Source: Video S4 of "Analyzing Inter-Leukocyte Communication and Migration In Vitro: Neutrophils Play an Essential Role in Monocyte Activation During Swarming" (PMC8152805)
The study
The authors film human blood leukocytes on glass slides patterned with small clusters of Staphylococcus aureus bioparticles, which serve as an artificial inflammation site, and compare how different leukocyte types move and behave, alone or mixed.

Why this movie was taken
It is the monocyte-only condition, to be compared with neutrophils alone and with a neutrophil and monocyte mixture. Monocytes were isolated from human blood by negative selection, stained with CellTracker deep red (cytoplasm, shown in magenta), and added at 0.6 million cells/mL to fibronectin-coated glass. The bioparticles carry AlexaFluor 594 (yellow) and sit on a printed spot about 30 µm in diameter; spots are 500 µm apart, so one is in view. The shared colour key lists green for neutrophils, but none were added here. Single panel, fluorescence time-lapse at 37°C and 5% CO2, 159 frames, acquisition 0 to 3 h; the exact frame interval is not stated and no clock is printed. Scale bar 30 µm.

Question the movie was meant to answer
How do monocytes on their own move and behave over time, both away from and at the bioparticle cluster?

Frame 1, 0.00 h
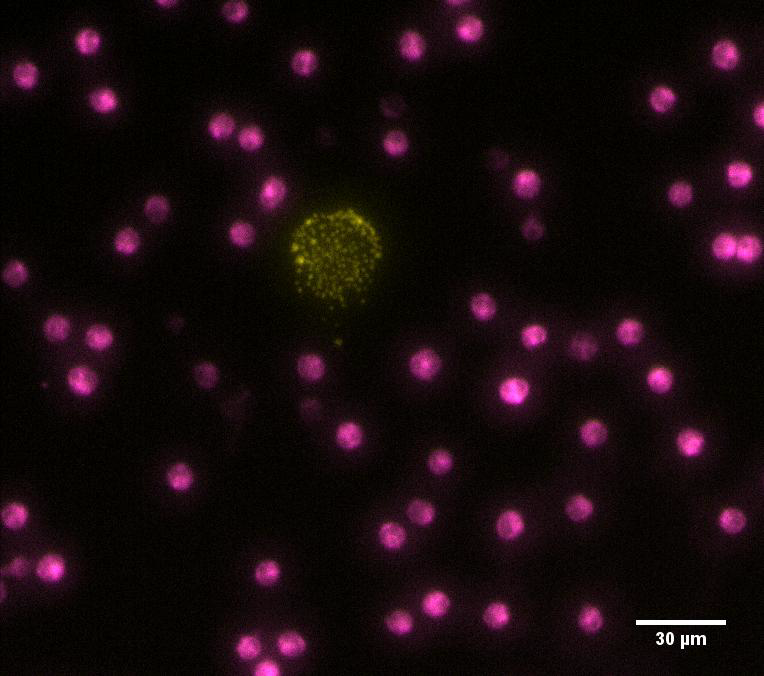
Monocytes are circulating phagocytes that, once they leave the blood, grip matrix through integrins, spread, crawl by actin-driven protrusion, and engulf microbes they recognise through pattern-recognition and opsonin receptors. Here the fibronectin on the glass offers integrin ligands, and the printed patch of killed-bacteria particles stands in for a focus of infection. The bioparticles cannot swim or multiply, so any chemical gradient would have to come from material shed by the particles, complement activated on them if serum is present, or mediators such as chemokines and leukotriene B4 released by cells that touch them. With no neutrophils to relay signals, the experiment asks whether monocytes alone can find the target, gather there and take it up.

At the start, the monocytes are still in a resting, blood-like state. They are round, about 9–10 µm across, with smooth CellTracker outlines and no clear front, tail or lamella, and they lie scattered as singles or small groups with no obvious bias toward the target. A few dim, blurred cells are probably still settling above the focal plane, though weak dye loading could also explain them. The cluster is an intact, densely speckled disc of about 30 µm; the nearest monocytes sit just outside it, and none is on it yet.

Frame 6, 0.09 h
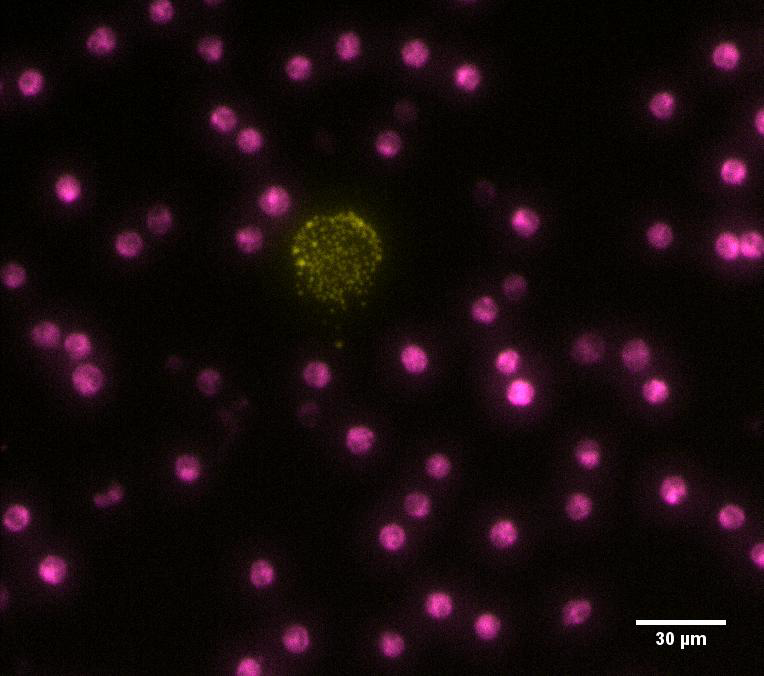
A minority of the monocytes have begun to move, and they still show little polarity and no pull toward the target. Most shift less than a third of a cell diameter, but about one in seven travels more than 10 µm in under six minutes while staying round, and one near the upper left goes about 30 µm along a steady path that brings it no closer to the bioparticles. Others, including the tight pair far to the right of the cluster, barely move. This is probably a population that grips the fibronectin unevenly: most cells are already held, while a few roll or crawl weakly. Many of the larger shifts share one direction, so passive drift of loosely attached cells may contribute.

One dim, small, two-lobed cell at the lower left is different. It covers nearly 40 µm up and to the right, against that common direction, which favours active crawling; it could be a polarised monocyte or a leftover lymphocyte or neutrophil.

The two monocytes closest to the cluster move only about 2 µm and remain several micrometres short of it. The target is untouched, so contact-triggered signalling by these cells is unlikely to have begun.

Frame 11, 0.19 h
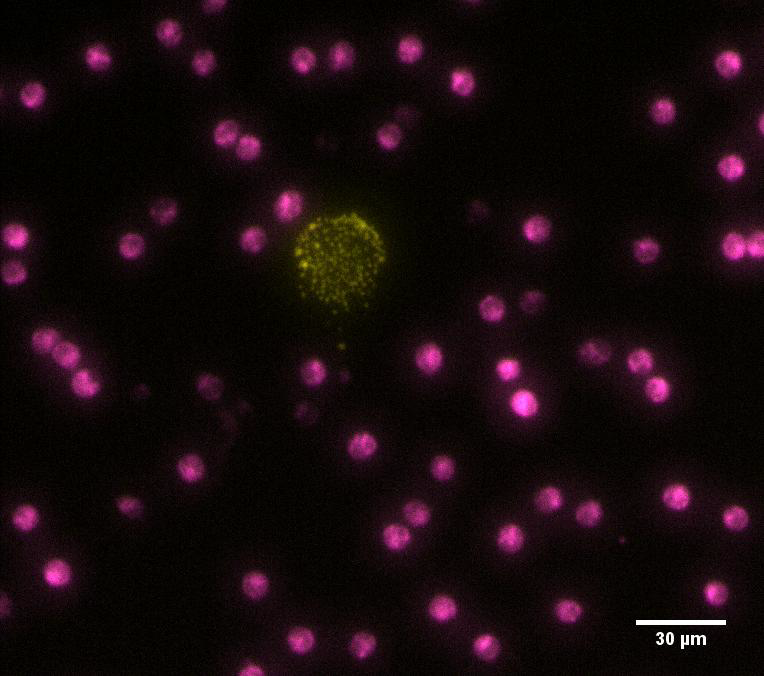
The monocytes are still mostly round and probing rather than hunting. One of the two nearest the cluster closes about a third of its gap, from roughly 8 to 5 µm, and lengthens slightly; the other keeps its distance. One cell at this pace could be reading a local cue or wandering by chance, and the bioparticles remain untouched.

Farther out, a few monocytes travel much faster, 19–24 µm in six minutes. They share a down-left heading, one of them continuing away from the target, while close neighbours move only a few micrometres. Being round and aligned, they are probably loosely held cells carried by weak flow, though crawling is not excluded; the slower neighbours are presumably anchored to fibronectin by integrins.

The dim two-lobed cell stretches, swings its long axis round, then draws in to a compact shape only about 8 µm away. These shape changes strengthen the case for actin-driven crawling, but not for its identity.

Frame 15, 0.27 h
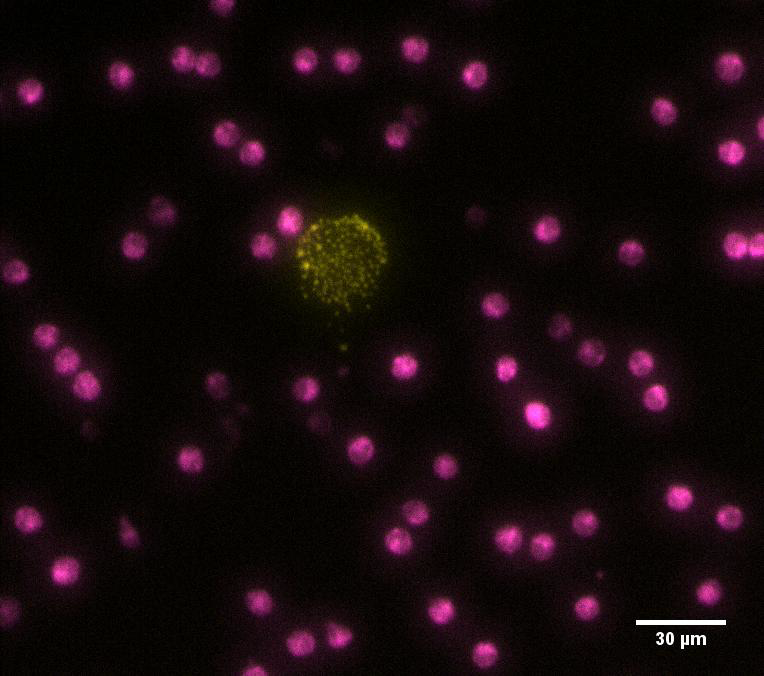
The monocytes are now leaning more toward active crawling than passive drift, and the two closest to the bioparticles are both closing in. Each moves about 3 µm nearer: the upper one ends within roughly 2 µm of the rim, while the lower one remains several micrometres away. Two neighbours advancing together fits a short-range cue, perhaps complement fragments or shed bacterial material, but chance is not excluded. Contact or uptake is not resolved, and the cluster stays intact.

Elsewhere, cells travel 8–16 µm in different directions: two at the upper left go down-right, one below the cluster goes left, and another comes down beside a neighbour. These mixed headings weaken my earlier suggestion of flow. The left-moving cell briefly becomes teardrop-shaped before rounding up, as expected if actin protrusion pushes out and then collapses without stable polarity.

The small two-lobed cell repeatedly stretches and contracts, yet ends only about 8 µm away, so its shape changes are not producing persistent migration.

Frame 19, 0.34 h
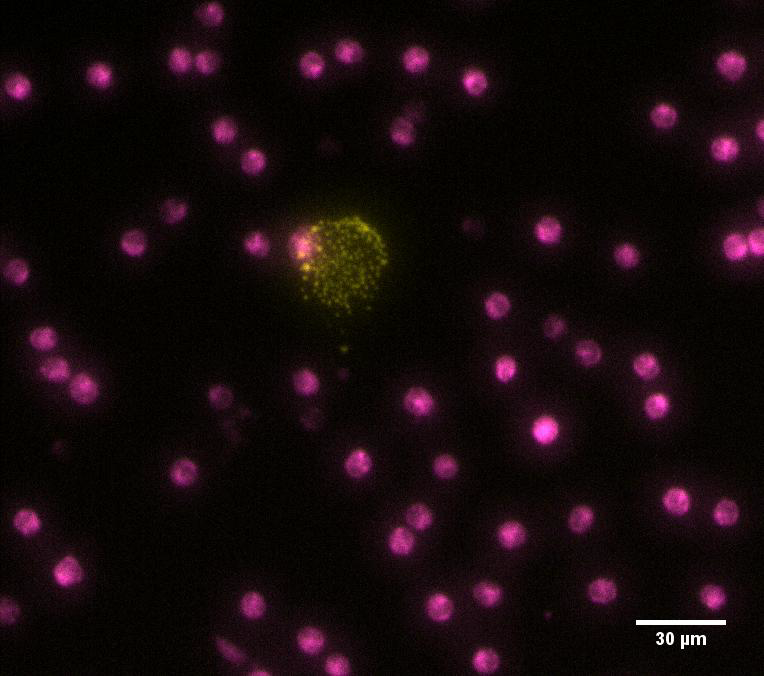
A monocyte has now reached the target for the first time. The upper of the two nearest cells moves about 9 µm in a steady advance and ends overlapping the cluster's rim, where its outline looks broader and more diffuse, as expected if it is beginning to flatten and grip particles through phagocytic receptors. Some bioparticles there look brighter, but overlap with the cell's signal could explain that, so uptake is not shown.

Its neighbour retreats about 2 µm, which weakens my earlier idea that both were reading a shared cue. Farther out there is no recruitment: the monocyte below and right of the cluster moves about 12 µm away, and another leaves its partner, travelling about 24 µm while staying round.

The small two-lobed cell corrects my last note: it now migrates persistently, about 50 µm away from the target at over 10 µm/min. That speed and elongation suggest a contaminating lymphocyte or neutrophil, though a polarised monocyte remains possible.

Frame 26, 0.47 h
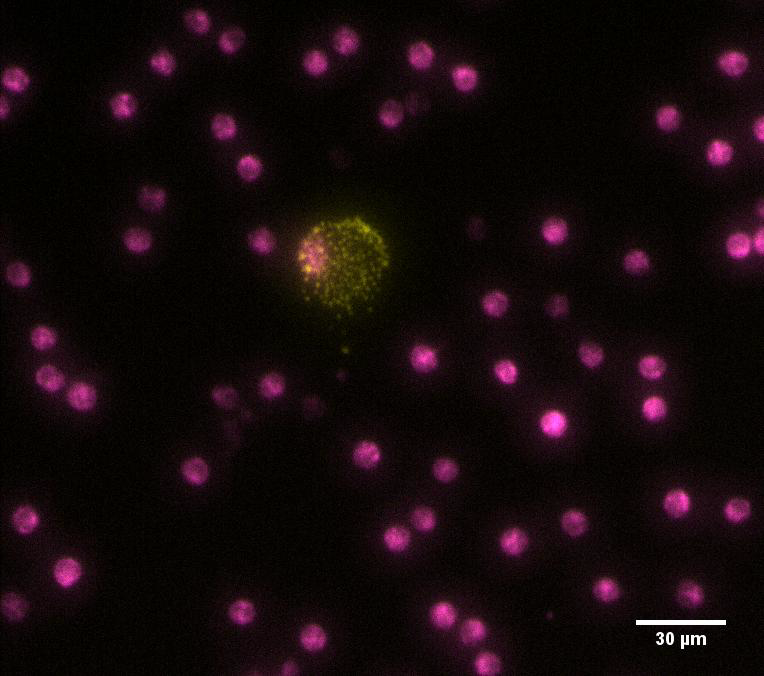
The first monocyte to arrive now commits to the target. It advances about 5 µm from the rim to lie within the cluster, and its CellTracker signal becomes dimmer and more diffuse, probably because it is flattening over particles held by phagocytic and integrin receptors. This supports the earlier reading of spreading. Bright bioparticles overlie the cell, but no cleared zone opens around it, so uptake remains unproven.

Contact has not yet triggered visible recruitment. The nearest neighbour closes only about 2 µm, and headings elsewhere are mixed: one monocyte below and right of the cluster briefly turns angular, as if protruding, and comes about 11 µm closer, while one below moves away. At the lower right, another strays about 8 µm and returns almost to its start, and at the upper left a touching pair separates. This fits local probing without a strong shared gradient; a weak or slowly building cue is not excluded. The fast, elongated cell is lost at the lower edge.

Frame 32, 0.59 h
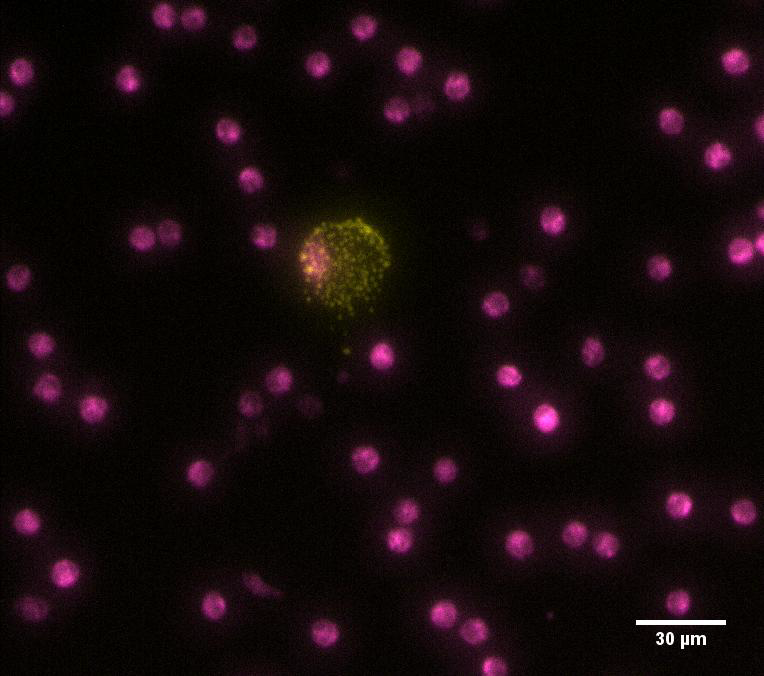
The first monocyte stays anchored in the target: its dim, diffuse CellTracker footprint holds position among the bioparticles, as expected of stable adhesion. The particles under it are not visibly cleared, so uptake is still unproven.

The cell below and right of the cluster gives the best test of attraction. It heads toward the target for about four minutes, closing from roughly 26 to 16 µm from the rim, then turns and skirts the cluster, briefly elongating, to finish about 18 µm away. An approach that breaks off suggests a weak cue or random exploration, rather than a steep gradient it can follow.

The nearest neighbour still stops several micrometres short. Other monocytes travel 13–15 µm in different directions; two draw close to a neighbour, another heads away from the target. This argues against both flow and recruitment.

An elongated cell enters at the lower edge, lingers beside a monocyte, then leaves at roughly 9 µm/min. It is probably the fast cell lost earlier, and is still possibly a contaminant.

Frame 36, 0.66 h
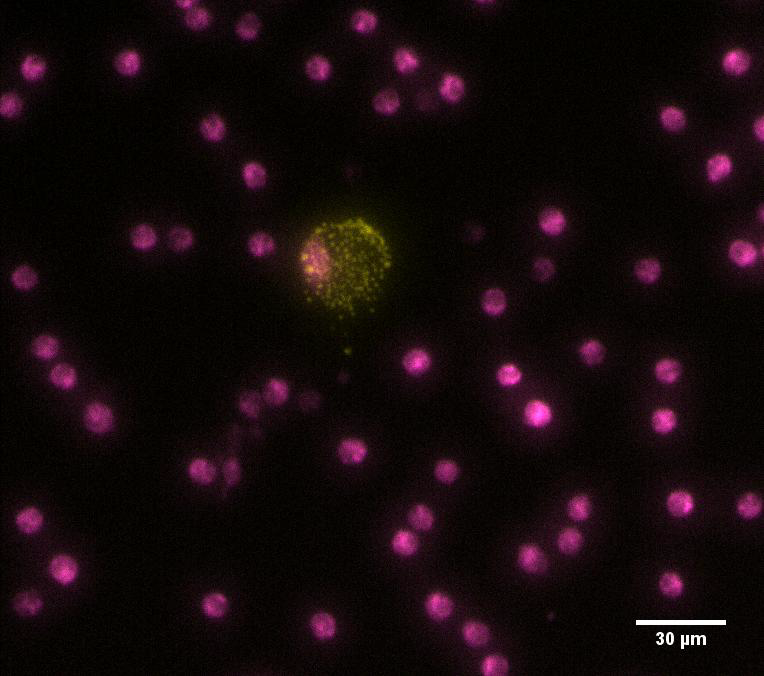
The monocytes keep exploring locally, and the one cell on the target still recruits no others. It holds its place among the bioparticles with an unchanged diffuse footprint, consistent with stable adhesion. The fine particle pattern beneath it is starting to lose contrast, by roughly a fifth relative to uncovered particles; that may be the first sign of particles being moved or taken up, but the change is small. Its nearest neighbour wanders about 3 µm and stays outside. The cell that skirted the cluster now moves steadily away, about 12 µm in some four minutes, ending roughly 25 µm from the rim. That strengthens the case for a weak cue or random search.

At the lower right, one monocyte closes on its neighbour, slides around it and pulls partly clear, travelling about 15 µm while its neighbour barely moves. Passive flow would not readily steer one cell around another, so this favours crawling with brief, weak contact.

The elongated cell turns back up the field, covering about 40 µm at roughly 9 µm/min. It narrows, then draws in beside a monocyte with a tail behind it, typical of fast amoeboid migration. It ends nearer the target but still about 60 µm away, so one approach does not show chemotaxis.

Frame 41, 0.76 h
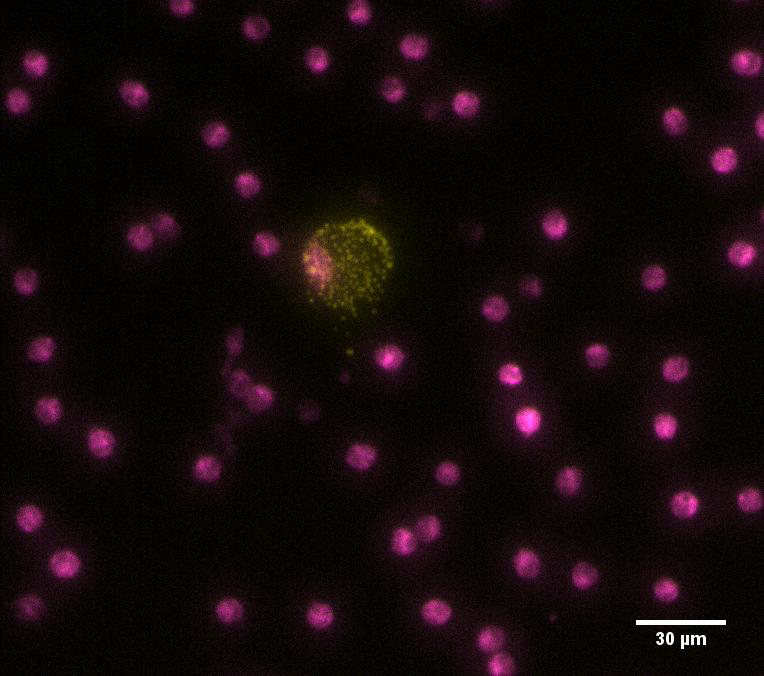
The monocytes are still searching locally, with no sustained recruitment to the target. The cell that had been leaving the cluster reverses and closes from roughly 25 to 18 µm of the rim, then stalls near its last turning point. These repeated reversals fit a weak cue or a random walk better than a steep gradient.

The first arrival keeps its diffuse footprint among the bioparticles, consistent with stable adhesion. The particle pattern beneath it keeps fading, now about a quarter weaker than uncovered particles, which suggests the cell is moving, lifting or beginning to internalise them. Its nearest neighbour barely moves.

At the lower right, two monocytes separate in opposite directions, widening their spacing from about 12 to 32 µm. One flow could not do this, so crawling is likely, although both stay nearly round. At the left, another pair comes together.

The elongated cell squeezes past two monocytes, bends and covers about 44 µm at roughly 7 µm/min, halving its distance to the rim to about 30 µm. It threads along dim CellTracker-bearing strands that have lain there since the start of the movie, probably membrane debris rather than its own tail. The approach now spans two intervals, but its detour leaves chemotaxis unproven.

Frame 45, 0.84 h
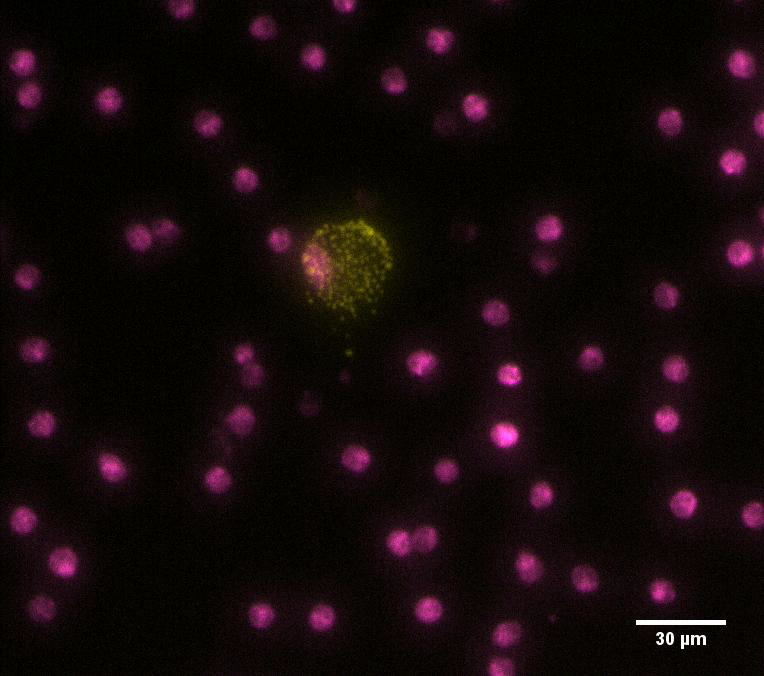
The monocytes still search without recruitment, and the strongest candidate for attraction has now turned back. The elongated cell advances to about 24 µm from the rim, then within roughly a minute swings its front sideways and backs off. It ends compact beside another cell, about 31 µm away. Losing its front so quickly fits actin protrusion repolarising during exploration; a weak cue is still possible, and contact with its neighbour may have contributed.

The cell below and right of the cluster briefly stretches, then retreats again from about 19 to 26 µm, repeating its earlier reversals. In contrast, the nearest neighbour advances about 4–5 µm late in the interval, halving its gap to roughly 4 µm. It has hovered here before without touching, so this is not yet recruitment.

The first arrival's diffuse footprint holds its place, and the bioparticles beneath it are about 30% lower in contrast than uncovered ones. Elsewhere, monocytes travel about 9–11 µm in opposing directions, staying nearly round, which again suggests weakly polarised crawling rather than flow.

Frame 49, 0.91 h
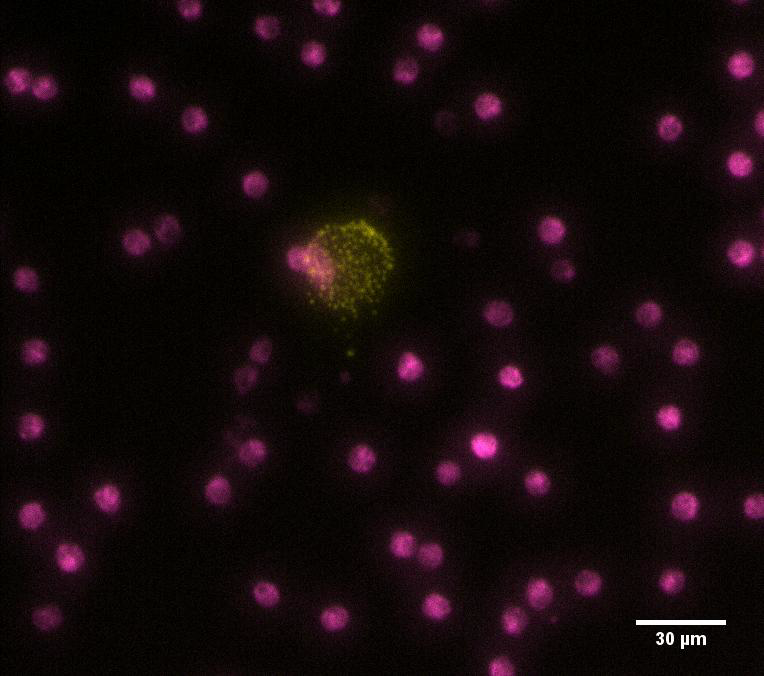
A second monocyte has now reached the target. The nearest neighbour, which had hovered outside for most of the hour, closes its last few micrometres mostly within about a minute, then slides slowly along until it abuts the first arrival at the cluster's rim and stays there. It is still round and bright, so unlike the first cell it has not visibly flattened. Since it stops against that cell, it may be held by cell–cell adhesion, by particles at the rim, or both. A local signal from the first arrival is possible, but this neighbour started close enough to arrive by chance. Beneath the first arrival the particle pattern has lost about a third of its contrast relative to uncovered bioparticles, so that cell appears to be handling its particles and not just lying on them, although this does not prove engulfment.

No wider recruitment follows. The monocyte below and right of the cluster pushes a protrusion away from the target, then rounds up and reverses, ending still about 25 µm out. The elongated cell skirts its neighbour and doubles back, remaining roughly 26 µm away. Others travel about 8–12 µm in mixed directions, as expected of unguided exploration.

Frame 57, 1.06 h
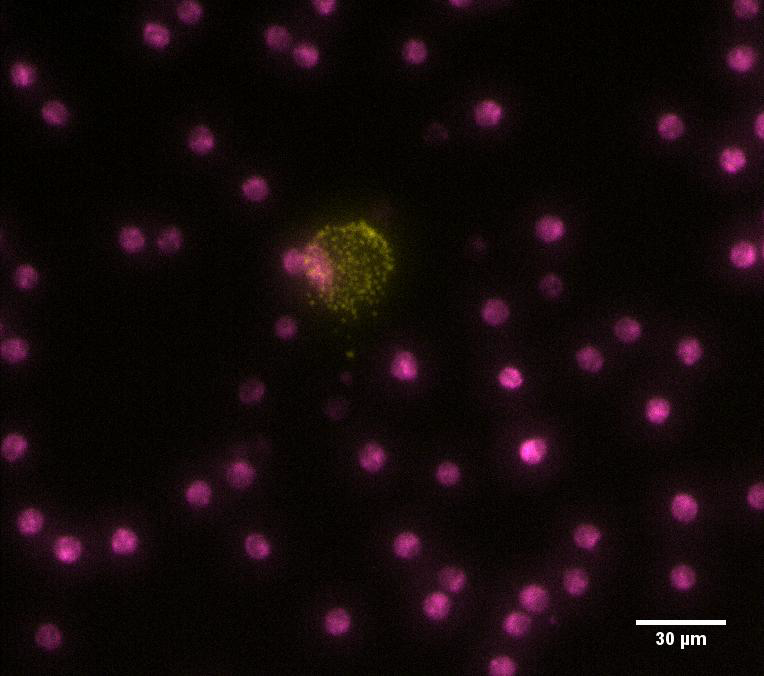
The clearest new event is a contact with the target that does not hold. At about 0.95 h the small elongated cell stretches toward the cluster, covering most of the distance in two minutes, and its leading tip reaches the lower rim. Within the next minute it rounds up and pulls back, then hovers about 15 µm off. Its approach was therefore closer than its earlier reversals suggested, yet touching bioparticles was not enough to capture it; a weak cue or a chance encounter both remain possible.

The two monocytes on the target behave differently. The second arrival stays against the first at the rim, nearly round, so it remains adherent without clear spreading. The first keeps its diffuse footprint over particles whose pattern stays faded compared with uncovered ones.

The monocyte below and right of the cluster backs off about 7 µm, drawn into a teardrop with its thin end toward the target, then recoils almost to its start. Probably that end stayed attached by integrins while the body moved, though it could be a new protrusion. At the lower right, another elongates, travels some 24 µm away from the target, touches a neighbour and parts within minutes: active crawling with weak, transient contact.

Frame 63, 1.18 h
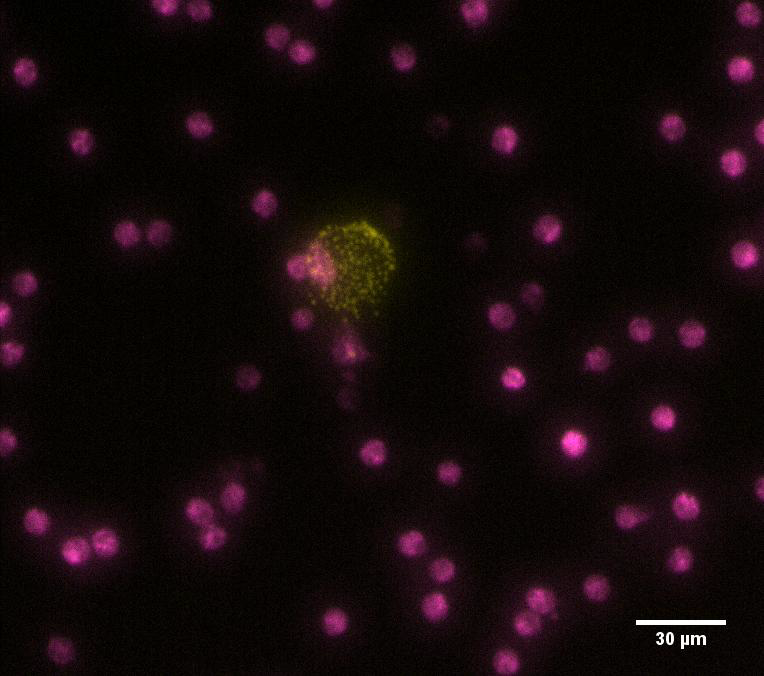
A third monocyte now engages bacterial material, although not the cluster itself. The cell below and right of the target, which had turned back repeatedly, first creeps a few micrometres inward. It then elongates, turns angular and dim, and makes most of its roughly 20 µm advance in about a minute, settling over a stray bioparticle just outside the rim. Spreading starts before the cell body reaches that particle, so either a thin leading edge touched it first or the cell had already switched to firmer integrin-based crawling. The particle stays visible within its footprint; binding is likely, but uptake is not shown.

The small cell, still round, drifts from about 14 to 8 µm off the rim, and another at the upper left closes some 5 µm. Together these weaken my purely random reading and leave room for a short-range cue. Farther out, two monocytes at the lower right travel about 14–16 µm away from the target, one drawing out a point toward a neighbour, so no field-wide gradient is evident. The two earlier arrivals hold position.

